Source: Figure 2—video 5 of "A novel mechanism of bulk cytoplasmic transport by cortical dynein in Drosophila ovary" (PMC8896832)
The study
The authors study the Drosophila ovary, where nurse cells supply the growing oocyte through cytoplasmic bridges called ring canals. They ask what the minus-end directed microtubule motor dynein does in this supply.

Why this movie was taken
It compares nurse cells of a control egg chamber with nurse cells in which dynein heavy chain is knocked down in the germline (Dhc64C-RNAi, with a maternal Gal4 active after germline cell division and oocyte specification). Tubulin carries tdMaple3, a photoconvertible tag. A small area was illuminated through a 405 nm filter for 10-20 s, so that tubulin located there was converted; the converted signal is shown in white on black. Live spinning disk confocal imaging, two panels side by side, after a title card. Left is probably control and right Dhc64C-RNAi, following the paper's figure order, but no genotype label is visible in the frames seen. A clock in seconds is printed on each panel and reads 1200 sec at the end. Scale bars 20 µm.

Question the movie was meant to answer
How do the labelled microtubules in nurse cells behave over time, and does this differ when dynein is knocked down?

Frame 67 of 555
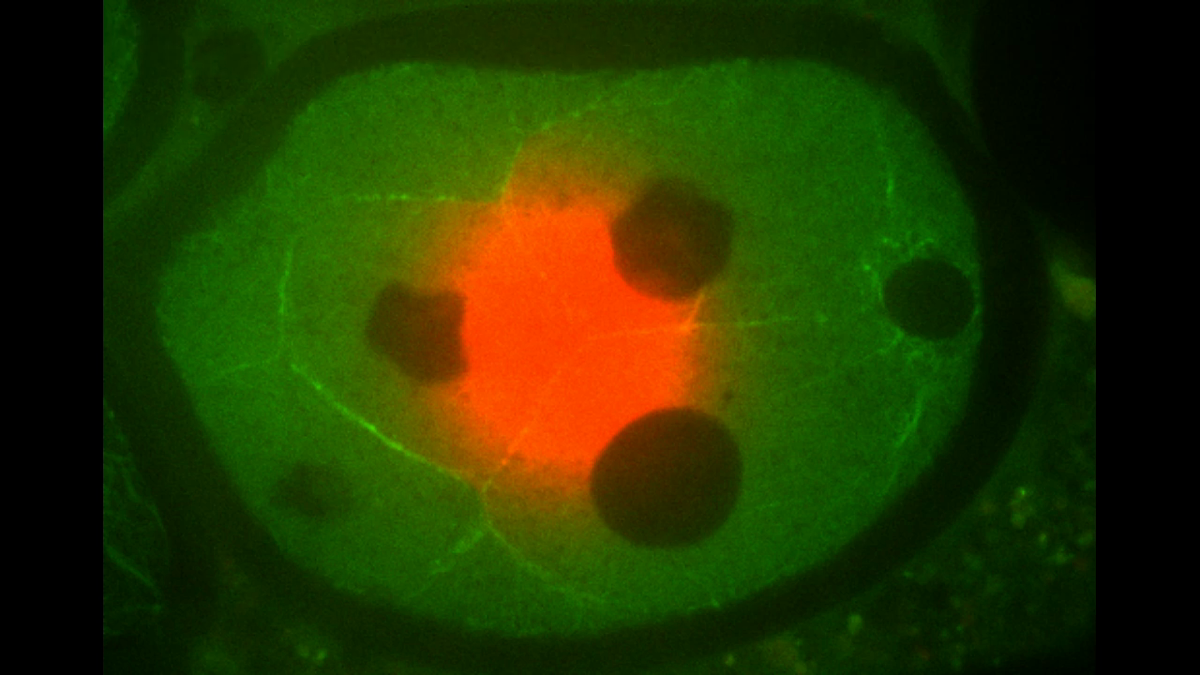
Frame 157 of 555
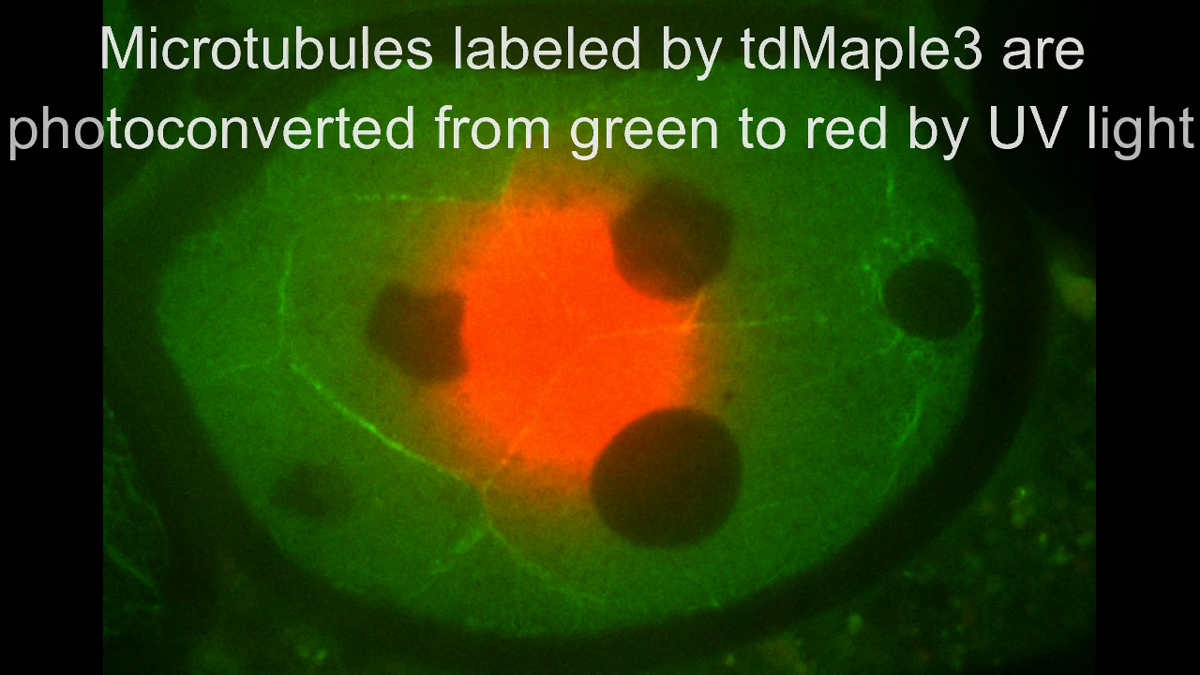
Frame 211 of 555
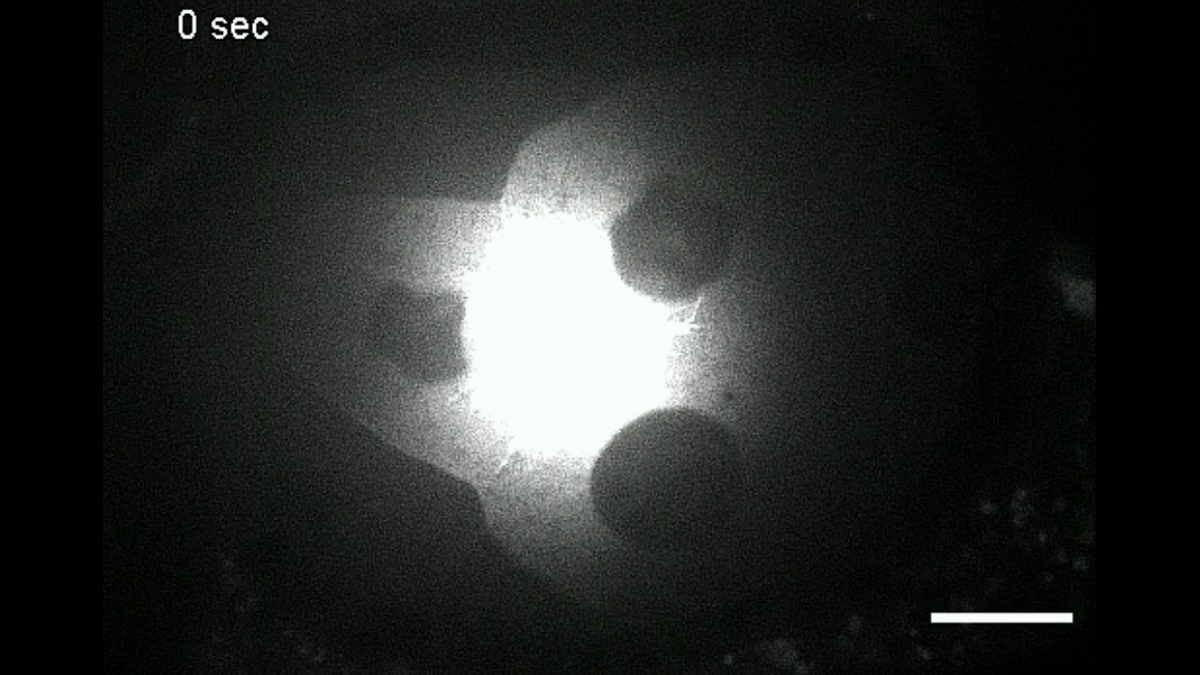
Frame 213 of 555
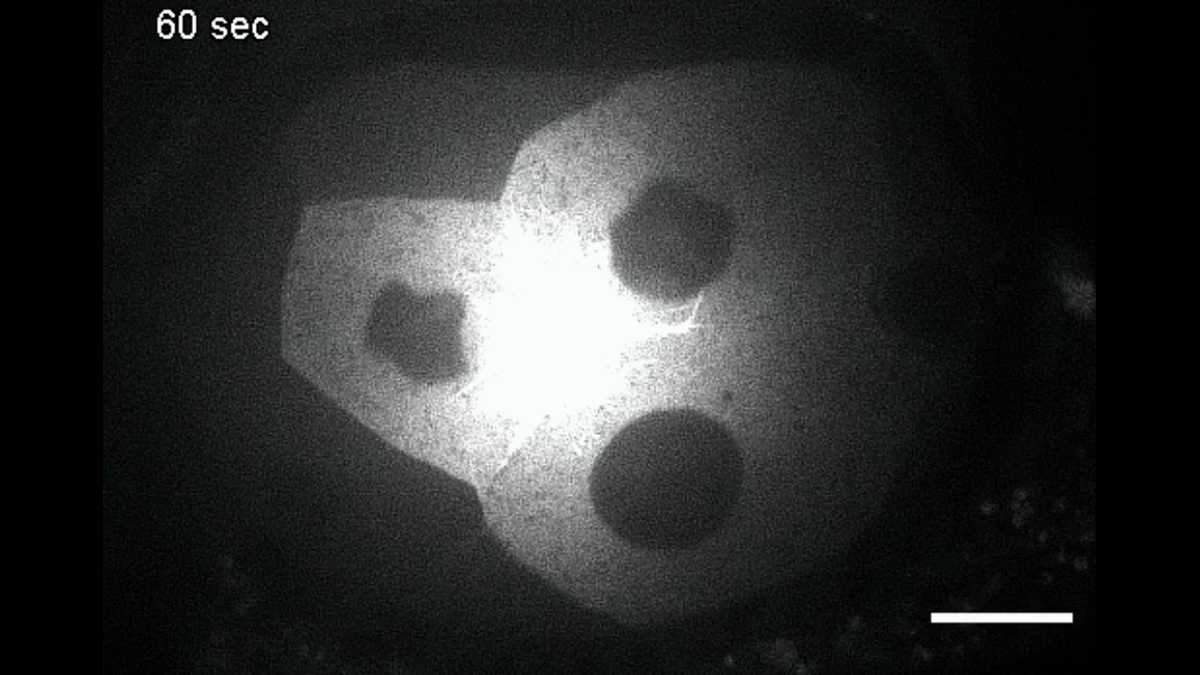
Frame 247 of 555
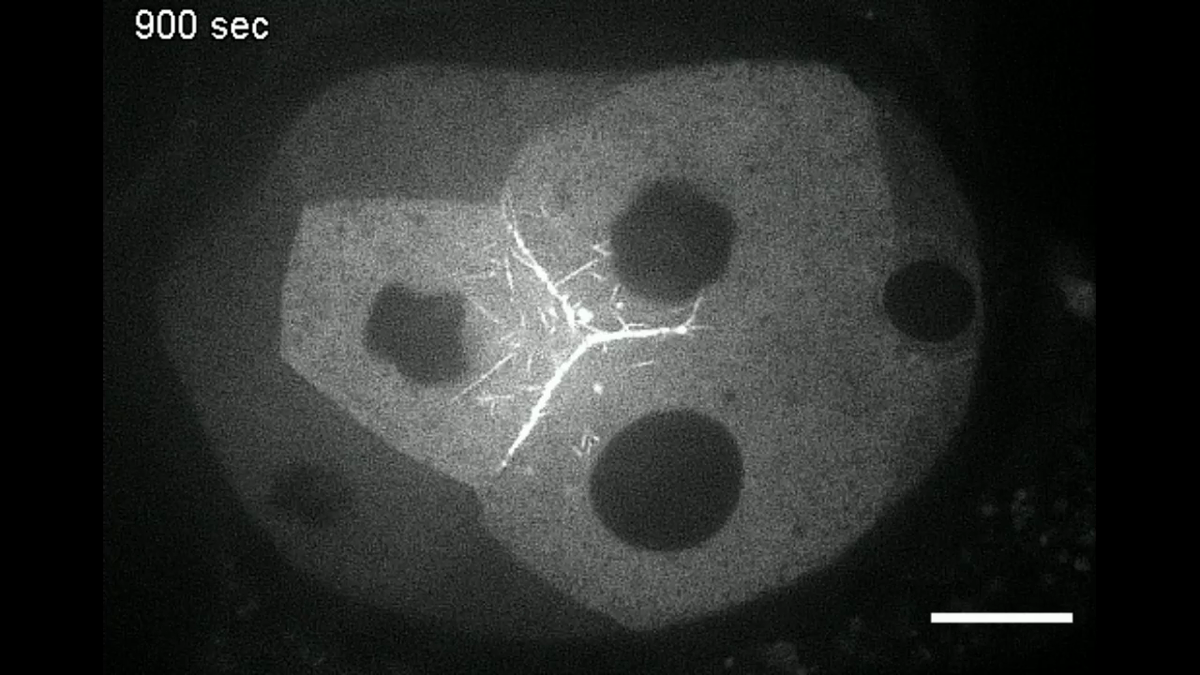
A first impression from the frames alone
The strongest cortical array takes up no visible converted tubulin, although the cell beside it is full of converted dimers. In the unconverted image (frame 67) the lower-left border carries the brightest, partly beaded tubulin line. The left-hand cell is filled with converted haze up to this membrane by 60-120 sec, yet at 1200 sec the membrane shows only a step in haze and no converted line; converted bundles stop where the original patch stopped. Dilution explains this poorly. Once dimers are mixed, polymer newly built from that pool should stand out from its own haze about as well as the unconverted line does. The array therefore seems to exchange few subunits in 20 min, and the knockdown bundles would be non-dynamic as well as immobile. The array could lie mainly on the unmarked side of the membrane, which would weaken the inference.

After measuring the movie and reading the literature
Cell-edge microtubules barely renew without dynein
In one fly egg chamber with reduced dynein, the bright microtubule line at a nurse cell's edge stays almost free of marked tubulin for 20 minutes although the cell beside it is full of it, while cell edges in one control chamber slowly light up, by renewal or by arrival of moving microtubules.

Two tests the claim most needs cannot be run: a late green image, to show that the line still exists, and a second knockdown chamber. Everything below concerns one knockdown and one control chamber.

Nurse cells of the fly ovary carry microtubules along their borders. In the knockdown chamber the brightest unconverted line follows the lower-left border. Converted tubulin fills the adjoining cell within minutes. If the line exchanged subunits with that pool, a converted line should appear with similar contrast.

It does not. Green contrast is 0.35 of haze; at 15-20 min the red line is 2.1 grey levels (0.1-6.3), without growth, where full exchange would read 31-42. Three of five nurse-cell borders gave usable fits, and all three exclude a full-size line. One of them, the right arm beyond the patch, has marked haze on both sides, so the first reader's worry about the side of the membrane does not apply there. Nuclear ratios and registration argue against scaling and drift.

A second, step-aligned measure ends near or below 1 at four of four knockdown borders and rises at three of three control borders. Injection shows its limit: a line on the unmarked side is clearly visible to it only at the lower-left border. The control rise may be moving converted microtubules reaching the cortex.

Evidence against zero exchange: all four knockdown borders drift slightly upward, red beads follow green beads with slope 0.14-0.22 of full exchange, and the right arm's bead slope is higher, 0.36, against nulls up to 0.25. The pooled slope is the same at time zero, which suggests bleed-through or stray conversion, yet 15-20% exchange remains possible. I therefore claim low, not absent, exchange.

Faint converted lines emerge near the right-hand, probably oocyte, nucleus, which suggests that the tubulin can polymerise; the numbers there are confounded by edges.

Seen: missing converted lines at the borders. Inferred: long-lived bundles (0.55). Untested: that dynein loss is the cause. Starvation, stress or stage could equally produce a stable cortical array; a stage 7 chamber in the author response has a border bundle.

The source paper reports immobility and straighter microtubules. Figure 2B' shows only the red channel, so the missing line cannot be noticed there. The nearest opened paper, PMC10368696, describes hyperacetylated cortical nurse-cell microtubules in starvation. What is left as new is the low uptake under dynein knockdown: a new case of a known kind. FRAP of border bundles with late green images in fed control, fed knockdown and starved chambers would decide it.

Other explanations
1. Array lies on the unmarked side (0.15 as full explanation). Line and membrane differ by about 1.2 px (0.17 µm) early, below resolution. Against: full exchange from the unmarked cell's own haze would read 31, not 2 (though that pool filled slowly, 26 to 62 grey levels over the movie); the right arm is marked on both sides. For: at the left, top and bottom borders the step-aligned test cannot see an unmarked-side line.
2. Array lost or out of focus after the green frame (0.15). No late green image. Against: nuclei and patch bundles stay registered and persist.
3. Converted dimers cannot polymerise (0.05). Against: faint converted lines emerge by eye near the right-hand, probably oocyte, nucleus. Weak: the slope there is already 0.49-0.58 at 60-180 s, so edges contribute, and spot contrast does not rise (0.40 to 0.39). The paper credits soluble tubulin with incorporation in the control oocyte.
4. Dilution or display scaling (0.05). Against: ratio test, similar nuclear ratios.
5. Partial exchange near 15-20% and not near zero: allowed by the bead slope and the upper bounds; it narrows the claim and does not overturn it.
6. Stability is real but due to starvation, stress or stage and not dynein loss (about 0.35 among stable readings). Starved nurse cells have cortical hyperacetylated microtubules; a stage 7 EMTB chamber in the author response shows a border bundle. Not testable here.

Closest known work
Nearest opened: PMC10368696 (passages): starvation depletes cytoplasmic and enriches cortical, K40-hyperacetylated nurse-cell microtubules. Same: a cortical nurse-cell array thought to be long-lived. Different: starvation/HDAC1, not dynein; no subunit-exchange measurement in the passages read.
PMC8896832 (source, opened): same chamber; immobility, not renewal.
Abstract only, not opened: PMC4943857 (Shot/Patronin foci stabilise minus ends in the oocyte) and PMC7612008 (Patronin-stabilised microtubules in early cysts).
Left as new: an estimate that converted tubulin enters nurse-cell border bundles little or not at all in one dynein-knockdown chamber, against a rise at control borders. No search result reported this (open titles and abstracts only).

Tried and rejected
Interior texture as uptake measure: knockdown red texture is vesicles and fixed pattern, control red/green ratio about 0.4-1.4, no genotype separation. Right-nucleus slope as quantitative positive control: edge-confounded, high at 60-180 s; visual evidence only. Top and bottom border fits: step too broad or displaced from the line; oocyte-side border gave -18.7 and lower-right 2.1 with a step at its bound, neither usable. Nuclear registration green to red failed at three nuclei because of the patch gradient; two agree to 0.35 px. Straight-line control profiles showed a clear peak at only 2 of 4 borders because cells move; replaced by step-aligned profiles, 3 of 3 rising. Loss of converted polymer from the patch was not timed because the haze saturates early.

